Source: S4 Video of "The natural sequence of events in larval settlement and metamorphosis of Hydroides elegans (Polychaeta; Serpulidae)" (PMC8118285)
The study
The authors film competent larvae of the tube worm Hydroides elegans on natural biofilms, on biofilms of the bacterium Pseudoalteromonas luteoviolacea, or in a crude preparation of that bacterium's tailocin arrays (phage-derived contractile structures), and compare their behaviour.

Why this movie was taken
It tests the same preparation on an unrelated larva, a competent veliger of the nudibranch Phestilla sibogae, which normally metamorphoses only to a soluble cue from its prey coral. The velum is its ciliated swimming and feeding organ. Transmitted light (microscope equipped for bright-field, phase and interference contrast), no fluorescent marker; colours are optical. One panel. Opening labels mark the velum and ciliated foot; "VC" means velar cell. The preparation, diluted 100-fold in seawater, also contains other bacterial products. No clock or scale bar is visible in the first and last frames; frame interval and magnification are not stated. Many frames are repeats, and the clip may be edited. Whether the opening view is before or after exposure is unsure.

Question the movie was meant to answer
What effect, if any, does the preparation have on this larva, including its velum and foot?

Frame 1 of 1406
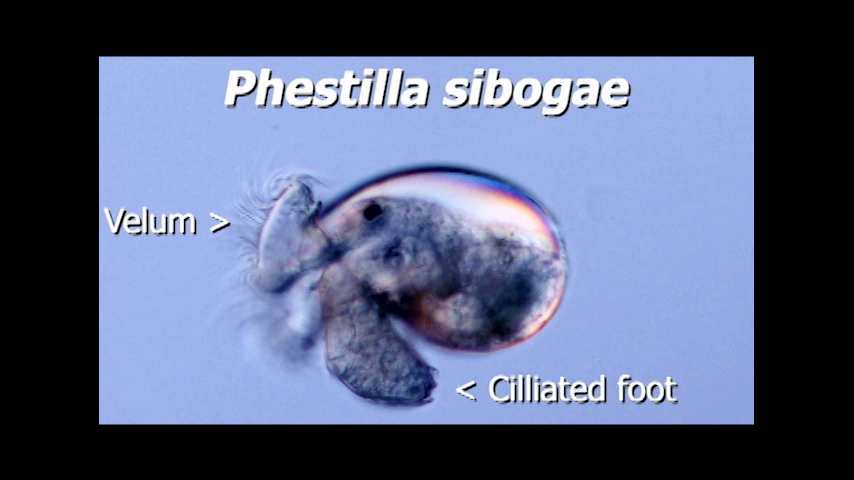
This competent Phestilla veliger is a swimming snail-like larva holding a juvenile sea slug's organs in readiness inside a transparent shell. Its velum carries large rim cells whose long compound cilia drive swimming and draw in food, while the ciliated foot lets it crawl and test surfaces. In other work, a soluble cue from prey coral acts through the larva's sensory and nervous system: the animal stops swimming, loses the velum, then slips out of its shell. Tailocins could act quite differently, because their contractile structures can puncture membranes, so the question is whether this preparation triggers that programme, injures exposed cells or does nothing. Other bacterial products in it could also contribute.

Here the larva is extended and its organs look largely intact. One velar lobe has a continuous margin fringed with long cilia, and the second lies out of focus behind it. The foot protrudes fully, with a mostly smooth outline but a ragged tip that could be cilia, the operculum edge or early damage. A pigmented eye sits in the head, and the dense visceral mass remains within the shell. Velar loss and shell exit have therefore not occurred, but one still cannot show ciliary beating or whether exposure has begun.

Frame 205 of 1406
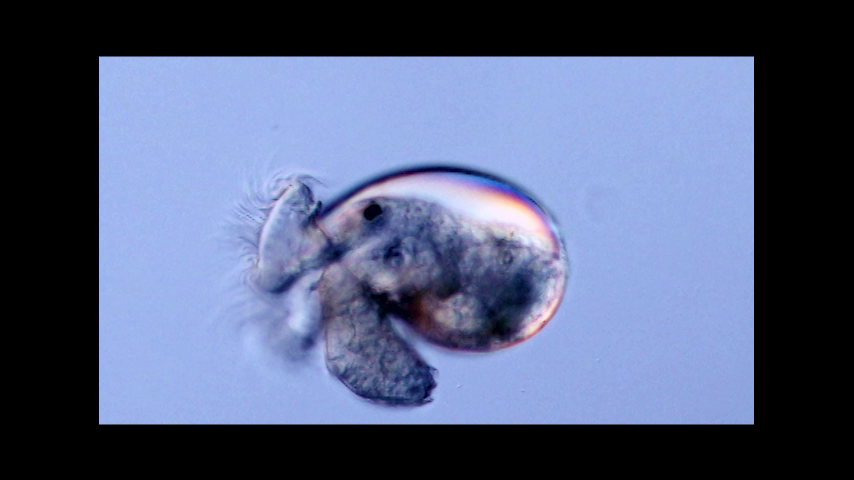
The larva shows no visible biological change across this interval: the velar lobe, foot, eye and visceral mass keep the same form, and even the individual long cilia on the velar rim hold the same curves. In living veligers these compound cilia usually beat several times a second, and a muscular foot and head rarely stay perfectly still. A whole animal fixed this exactly is most likely a held still behind the labels, so it is not evidence that the preparation has arrested the cilia or paralysed the larva.

Some cilia are broken into fine, comb-like stripes, as interlaced video does to fast-moving objects, so they were probably beating when the picture was taken. The velar margin remains continuous, with no cells visibly detaching. The ragged foot tip has not progressed either, but in a held image that cannot separate normal structure from early damage.

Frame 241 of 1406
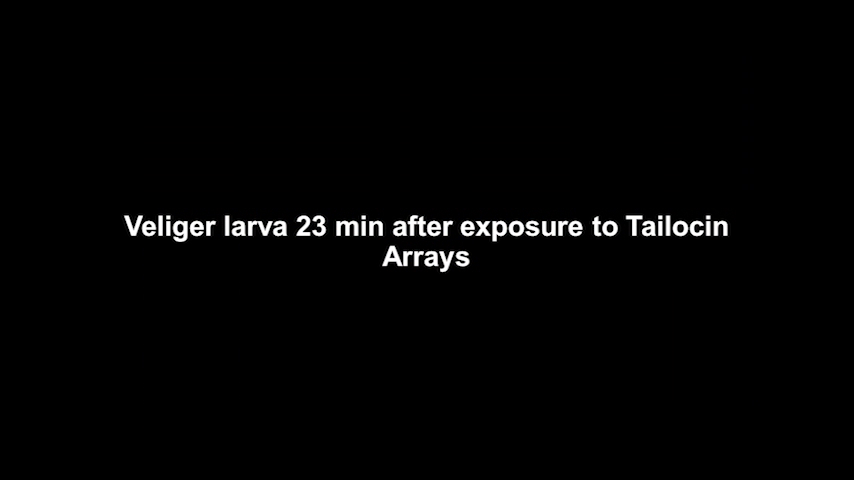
The larva shows no change before the film cuts away: velum, foot and viscera keep exactly the form of the held image. The title now announces a veliger 23 minutes after exposure to the tailocin arrays, so the opening view is probably an unexposed or earlier reference, though the title does not say which, or whether the same animal follows.

That time point helps separate the possible mechanisms. In other work on Phestilla, the coral cue can stop swimming and make the larva pull in its velum within seconds, but the velum is lost over hours and the shell is left later still. Membrane puncture could instead swell or detach exposed cells within minutes. Velar cells already coming away at 23 minutes would therefore look more like direct injury than normal metamorphosis, although other bacterial products could also cause it. An intact velum would not yet rule out slow induction.

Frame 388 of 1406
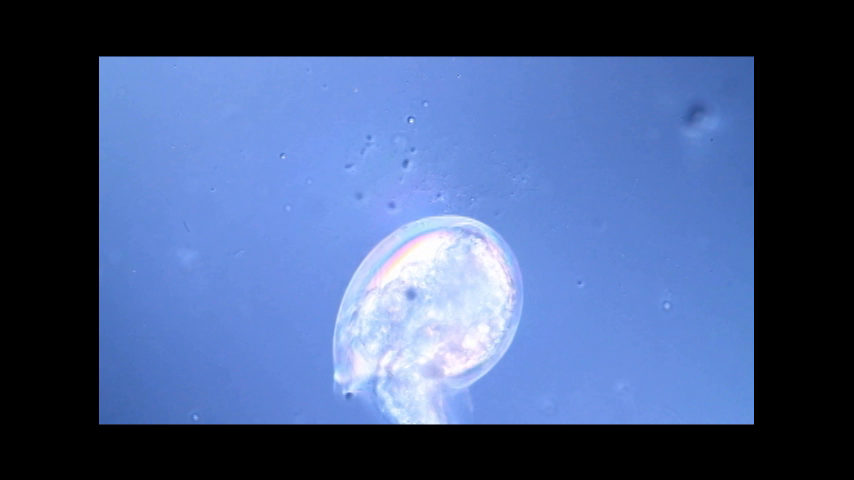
At 23 minutes, going by the title, the exposed larva still occupies its shell, so it has not completed metamorphosis. The visceral mass fills most of the intact, transparent shell, and a thick column of soft tissue, probably mainly the foot, extends through the aperture. A dark, round eye lies about halfway back along the shell. In the opening larva, with its velum spread, the eye sat only about a fifth of a shell length behind the lip. The head is therefore probably already drawn partly back by the retractor muscle while the foot stays out. A strongly alarmed veliger would go further, pulling in the foot too and sealing the opening with the operculum.

No velum is visible: it could be folded inside or lie outside the view, so velar cell loss cannot be judged. A loose patch of rounded bodies and fine granules already lies in the water beside the closed end of the shell. They could be cells shed during the unfilmed exposure, bacteria or particles of the crude preparation, and nothing here ties them to the larva.

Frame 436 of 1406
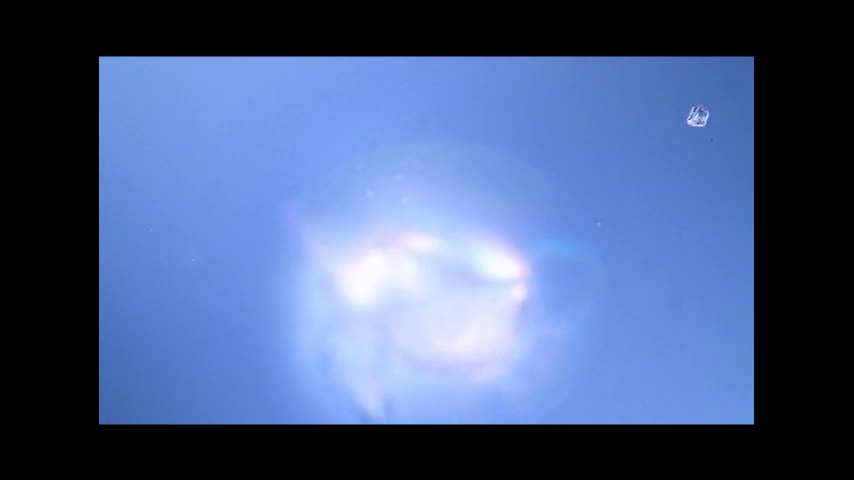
The exposed larva is probably turning its shell slowly: the aperture edge swings up and around toward the shell's former closed side, while a separate body in the water holds its place. The focal plane shifts at the same time, so part of the apparent movement and all of the swelling of the outline may be optical. If the turn is real, the head-foot muscles or still-beating cilia could drive it, which would argue against complete paralysis at 23 minutes, but passive drift would look similar.

The visceral mass stays inside the shell, and soft tissue still extends blurrily from the aperture, so the animal has neither left its shell nor clearly withdrawn.

The body in the water sharpens into a small, refractile, angular object. It was already there, blurred, so the larva did not shed it now. It could be a mineral grain, a clump of preparation or a previously lost cell; the velum, still unresolved, remains the real test.

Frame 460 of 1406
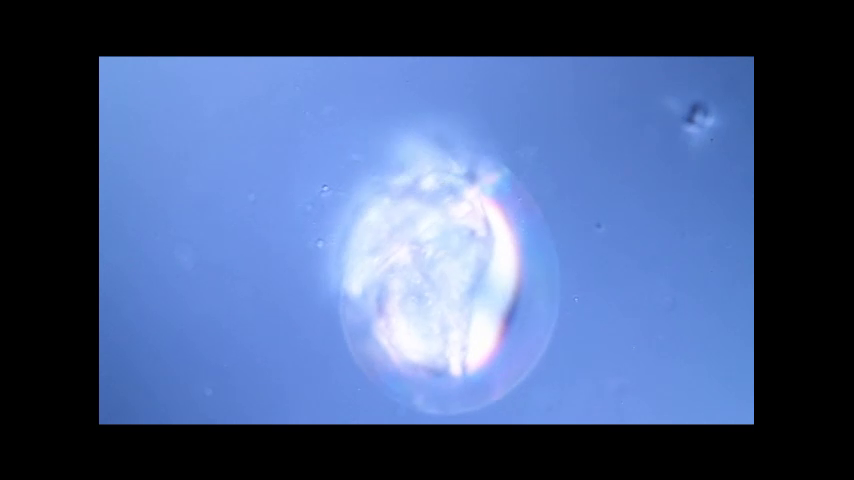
The exposed larva really does turn in its shell. The body axis swings steadily while the refractile body nearby holds its place, so focus alone cannot explain it. Beating velar cilia or muscle pulling on the head-foot could drive this, and if so some effectors still work at 23 minutes; drift of a limp animal remains possible.

As focus reaches the larva, the shell resolves as a smooth, unbroken, transparent capsule, confirming that its earlier swollen outline was optical. A clear gap separates the shell wall from much of the compact visceral mass, which shows no obvious rupture. Soft tissue still bulges from the aperture, probably head-foot with velum, so the larva has neither fully withdrawn nor left its shell.

A few small, rounded bodies lie just outside, close to this tissue. They could be detached cells or particles of the preparation, but they appear as focus changes, so no shedding is shown. The velar margin is still too blurred to judge.

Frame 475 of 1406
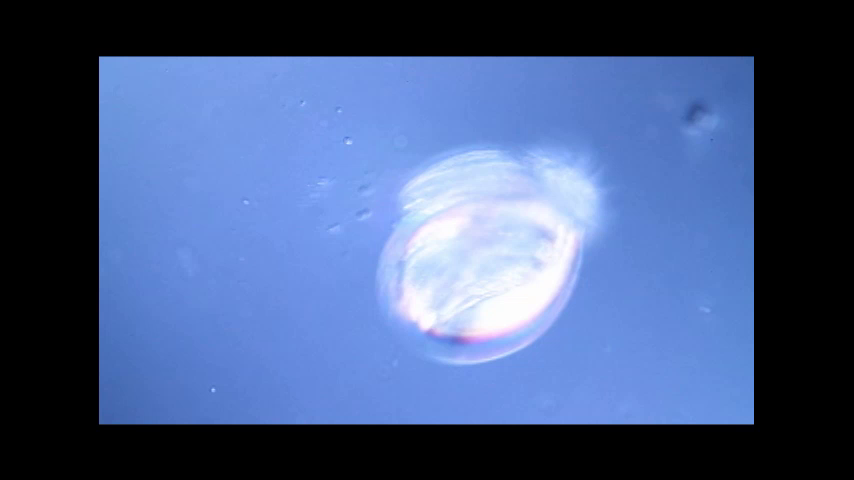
The exposed larva now carries its head forward and swims, turning faster and shifting position with its aperture swinging ahead while the distant refractile body stays put. Velar cilia are probably the main motor: a fluffy tuft edged with fine, cilia-like processes projects past the shell lip, where the velum should be. The nearest small bodies streak and move along with the animal while the distant body does not. This favours local water flow over passive drift and makes complete ciliary arrest unlikely.

The eye comes into focus just inside the shell, about a quarter of a shell length behind the lip. That nearly matches the extended opening larva, whereas it lay about halfway back when this animal first appeared. The velum is therefore probably at least partly out now. Beside the tuft, broad tissue with long, parallel, curved strands lies folded along the shell, most likely the foot bent back as in the opening view.

More small bodies are visible beside the shell. They could be shed cells, but the focus also changed and none is seen leaving, so injury remains unproven.

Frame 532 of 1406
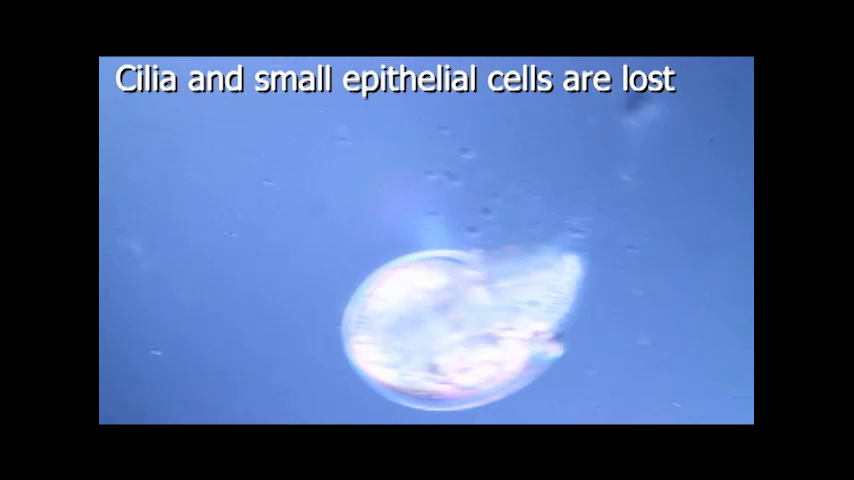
The exposed larva pulls in its velum, its swimming stops, and it then seems to shed small cells from the foot. While the turn is fast, the ciliated tuft still projects from the aperture. Within about three frames the tuft is gone, the turn nearly ceases, and the eye lies about halfway back in the shell instead of just inside it. The retractor muscle has therefore probably drawn in head and velum first, leaving the foot outside. Loss of the velar drive explains the sudden stop better than loss of cilia.

The exposed foot folds down toward the aperture. Small bodies come into view against its tip, then stay behind as a short trail as the tip moves away, with faint strands between. The authors' caption names the loss as cilia and small epithelial cells, which fits this trail, though focus also sharpens and no single detachment is resolved. Membrane damage by tailocins could loosen such cells, as could other bacterial products. The larger loose patch is different: the moving larva carried it along from beside the shell, so it was not shed here. The final shift is stage movement.

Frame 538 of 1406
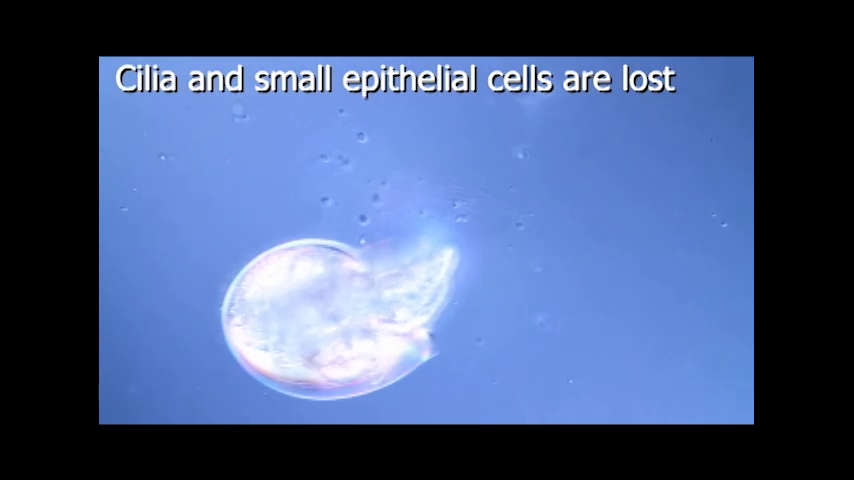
The larva itself does almost nothing in this brief interval: shell, foot and loose bodies all move together, so the stage carried them and the animal did not swim. That fits a veliger whose velum is folded inside the shell, with only the foot exposed. The bodies near the foot broadly keep their spacing and are not swept into a stream, so no strong ciliary current acts at this spot, though a few frames are too short to show that beating has stopped.

The position of the loose patch cannot by itself show where its bodies came from. They lie off the exposed tissue now, but the larva dragged them along while it turned. Their rounded, cell-like form and their clustering around one animal still fit shed cells better than evenly mixed preparation. No cell is seen detaching here.

The foot keeps a continuous outer edge with granular, possibly cellular, texture beneath, so this tissue has not disintegrated. The haze at its tip is a fixed optical glow, and cilia cannot be judged there. The viscera remain inside the intact shell.

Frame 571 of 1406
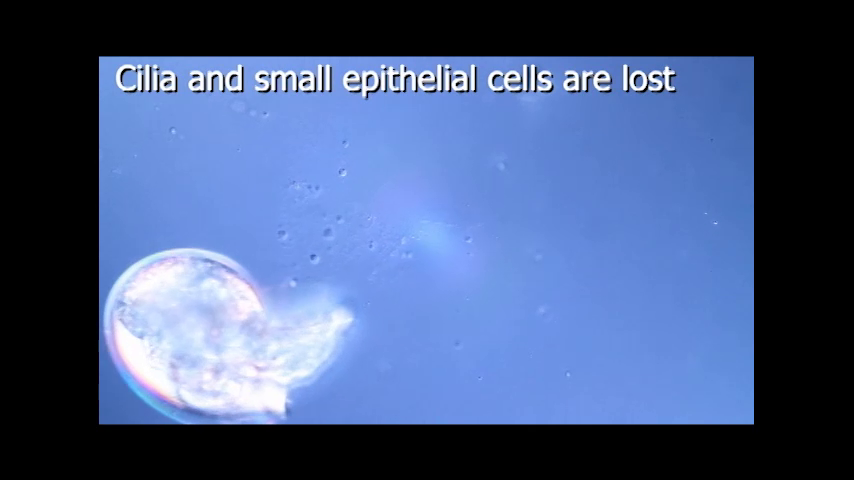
The exposed larva moves again, but not as a veliger normally swims. It travels mostly shell-first, about half a shell length in some 30 frames, with its foot trailing and its body turning slightly. Bodies beside it move far less, so the stage is not carrying it. A healthy veliger normally swims with its velum leading, yet no velum shows at the aperture here. The drive is therefore more likely weak, from foot cilia or whatever velar cilia still reach the water, or the larva is simply drifting. The nearby rounded bodies follow slowly and are not driven away from the aperture, as expected of dragged water rather than a strong ciliary jet.

The field of fine granules beyond these bodies becomes clearer as the larva leaves it behind. Similar granules lay beside the shell when this animal first appeared, so they are not a new release. They could be cilia and cell fragments, perhaps held together by mucus, or preparation debris. The foot stays extended, and the viscera remain inside the shell, so neither full withdrawal nor metamorphic exit has followed.

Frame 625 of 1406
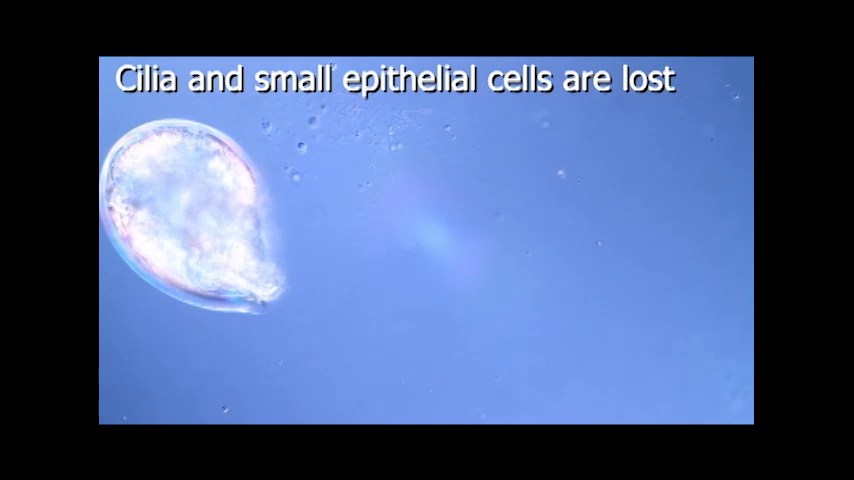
The exposed larva now pulls its foot into the shell, following the velum, so its retractor muscle, and some nerve or muscle excitation to trigger it, still work. The foot stays extended while the animal turns slightly, then bends and disappears from outside within about six frames, leaving only a small granular tuft at the aperture. The clear space between shell wall and viscera fills with tissue at the same moment, as expected if the soft body is drawn inside. The shell swings as the foot goes in, probably in recoil, but that turn would not easily explain the filling.

Velum first and foot last is the usual order in a veliger, because the operculum on the foot closes the opening. Withdrawal protects exposed epithelium, so this may be a defence against irritation, though an undisturbed veliger can also retract spontaneously. It is the opposite of metamorphic shell exit. The aperture is not visibly sealed, and no fresh burst of cells accompanies the contraction. The earlier bodies stay in a loose cloud; most of the animal's travel before the contraction is shared with them, so it is stage movement.

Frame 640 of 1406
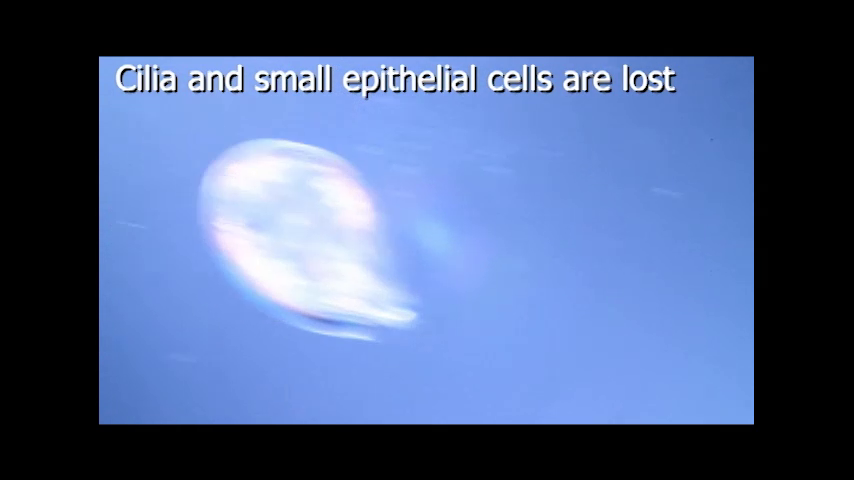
The larva starts to re-extend, so its withdrawal was partial and brief. Over the first several frames, while the shell and loose bodies hold still and in focus, soft tissue at the aperture pushes a little farther past the shell lip. It then lengthens into a short, smooth-looking tongue before motion blur hides its tip. Probably the retractor muscle relaxes and fluid pressure, with the head-foot's own muscles, pushes the tissue out again. A contraction followed by re-emergence fits a transient protective reflex, or spontaneous retraction, better than a fixed contracture from damage. Only a small part of the lobe has returned, so this is neither full recovery nor metamorphic shell exit.

The larva's sudden sideways travel is not swimming: the loose bodies streak the same way by about the same distance, so the stage is moving. Focus has also softened, so neither the cilia nor any new shedding can be judged.

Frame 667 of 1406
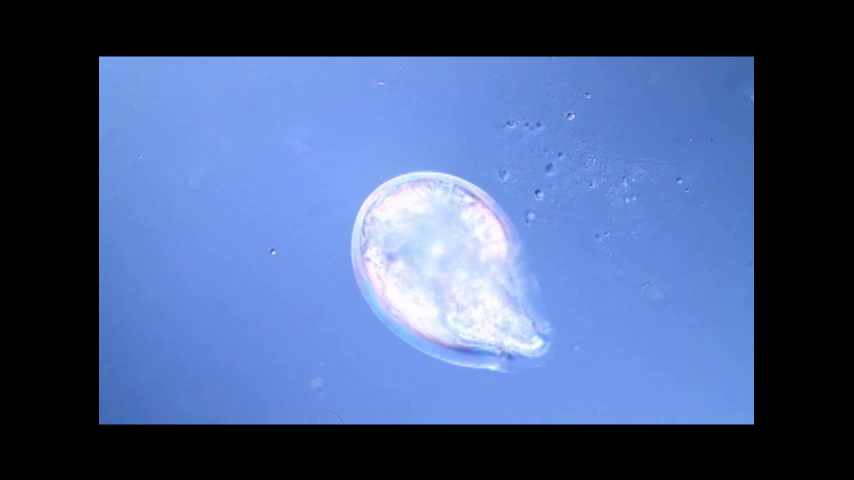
The larva pauses half-withdrawn: once the stage stops, the short tongue of tissue at the aperture keeps the same length and shape, so the re-extension I described has stalled. The retractor muscle is probably still partly contracted, holding most of the head-foot and velum inside, where tissue fills much of the shell. This could be continued protection or a resting posture, and the interval is too short to call it paralysis.

The animal neither turns nor swims, and the loose bodies keep their spacing, even those nearest it, so no strong ciliary current reaches them. Cilia may be lost or arrested, but a velum folded inside the shell would also drive little flow.

The rounded bodies and fine granules remain clustered off one side of the larva, with only scattered specks elsewhere. That patchiness supports locally shed cells and fragments, perhaps held in mucus, over evenly mixed preparation. The tongue's tip looks small and knobbly, but no cell leaves it, and the shell remains intact.

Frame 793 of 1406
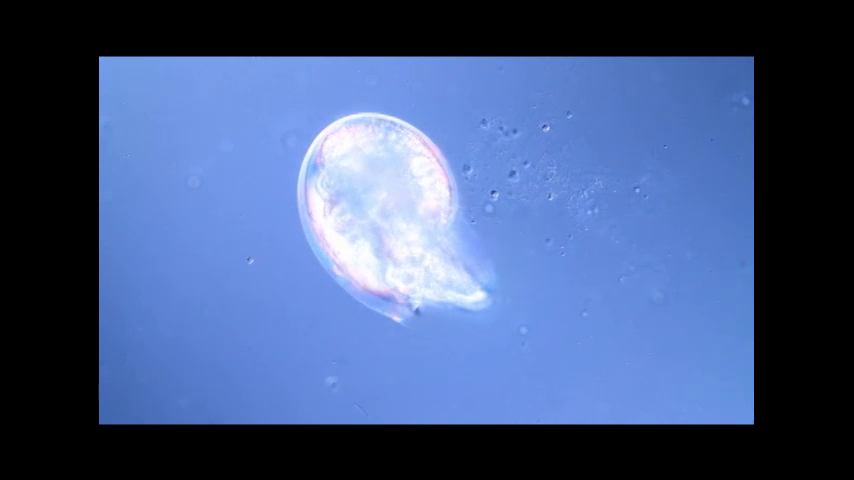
The larva ends its pause and slowly pushes soft tissue out again, so the half-withdrawn state was a temporary hold, not a fixed contracture. The tongue first edges away from the shell lip, while the shell barely shifts; it then holds, and later spreads further to the side, leaving a wider gap at the lip. Probably the retractor muscle is relaxing in stages, although turning of the shell exaggerates the change.

Only after the first extension does the animal start to travel, gathering speed shell-first and turning slightly. The distant body shifts much less, so stage movement cannot explain it all. Re-exposed cilia may be supplying the drive, which weakens the idea of complete ciliary arrest, but a current could also contribute. The nearest rounded bodies partly follow the shell, as expected of dragged water.

A hazy fringe surrounds the tongue, but defocus hides whether it is cilia. No new cell release is visible, and the viscera remain inside the shell.

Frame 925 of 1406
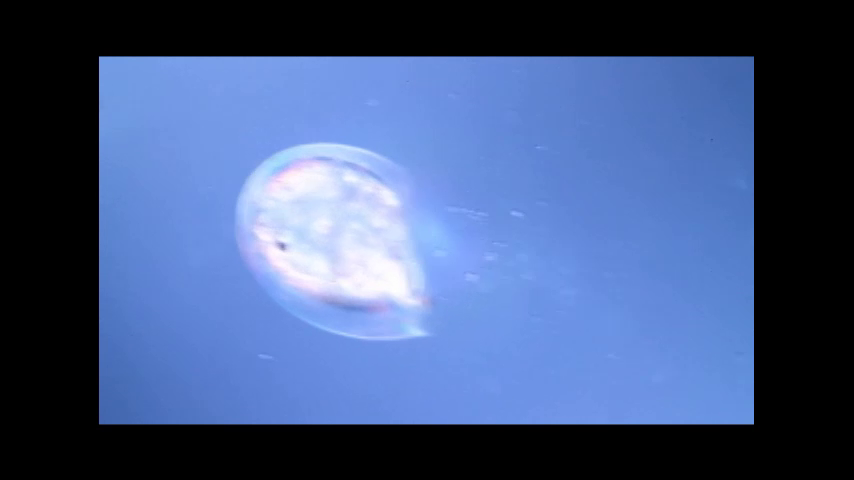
The larva pulls its foot back in, so the re-extension I described was again temporary and its retractor muscle still works. The lobe stays out while the shell keeps travelling past bodies that move little. It then vanishes within about six frames, with a small jerk of the shell, and does not return. That speed matches the first withdrawal and points to an active muscle twitch rather than slow collapse. The tissue now ends well inside the shell lip, and a thin, straight edge across the aperture could be the operculum or just the shell margin. The glow beside the aperture stays fixed in the view as the animal moves, so it is optical and not protruding velum.

A dark, sharply bounded spot comes into focus deep in the shell, about three-quarters of the way back from the lip. It lay about a quarter of the way back with the velum out and about halfway with only the foot out. This stepwise retreat fits an eye drawn in with the head, and means the velum is probably deep inside too.

Travel ending with withdrawal suggests cilia on the lobe supplied some drive, though the timing is not proof. Later displacement is largely shared with the surroundings. No new shedding is visible.

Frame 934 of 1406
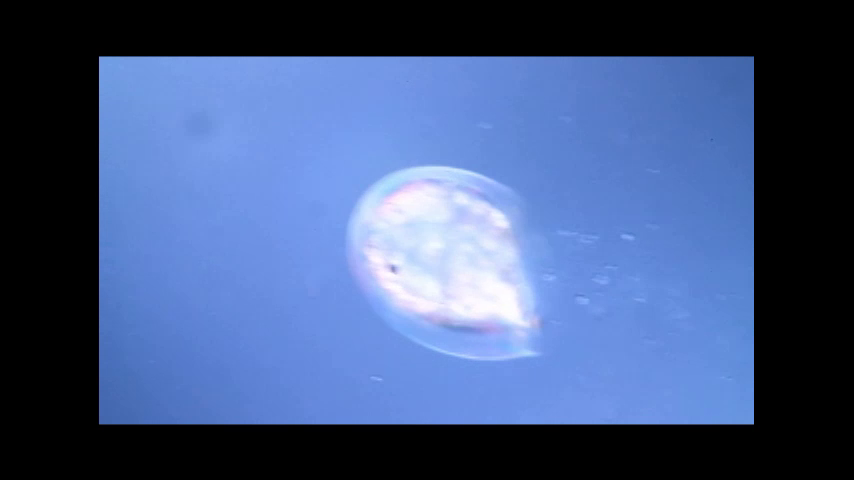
The larva stays withdrawn and does almost nothing by itself: shell and loose bodies travel the same distance together, so the stage carries them. When motion blur clears briefly, no lobe is resolved outside the aperture and tissue ends along a nearly straight line inside the lip, perhaps against the operculum. The retractor muscle is probably holding the head-foot in.

The dark spot is a compact, sharply bounded oval, still about three-quarters of a shell length behind the lip. Its place deep in the shell fits an eye carried back with the head in full withdrawal, and the velum that it accompanies is probably folded nearby. A velum held there drives no swimming, so the animal's stillness says nothing about whether its cilia can beat.

The loose bodies also resolve as small, rounded, separate particles, still concentrated on the aperture side. Their form fits epithelial cells better than fine debris, but it does not identify them, and none is seen leaving. The shell and visceral mass remain intact, so there is still no shell exit.

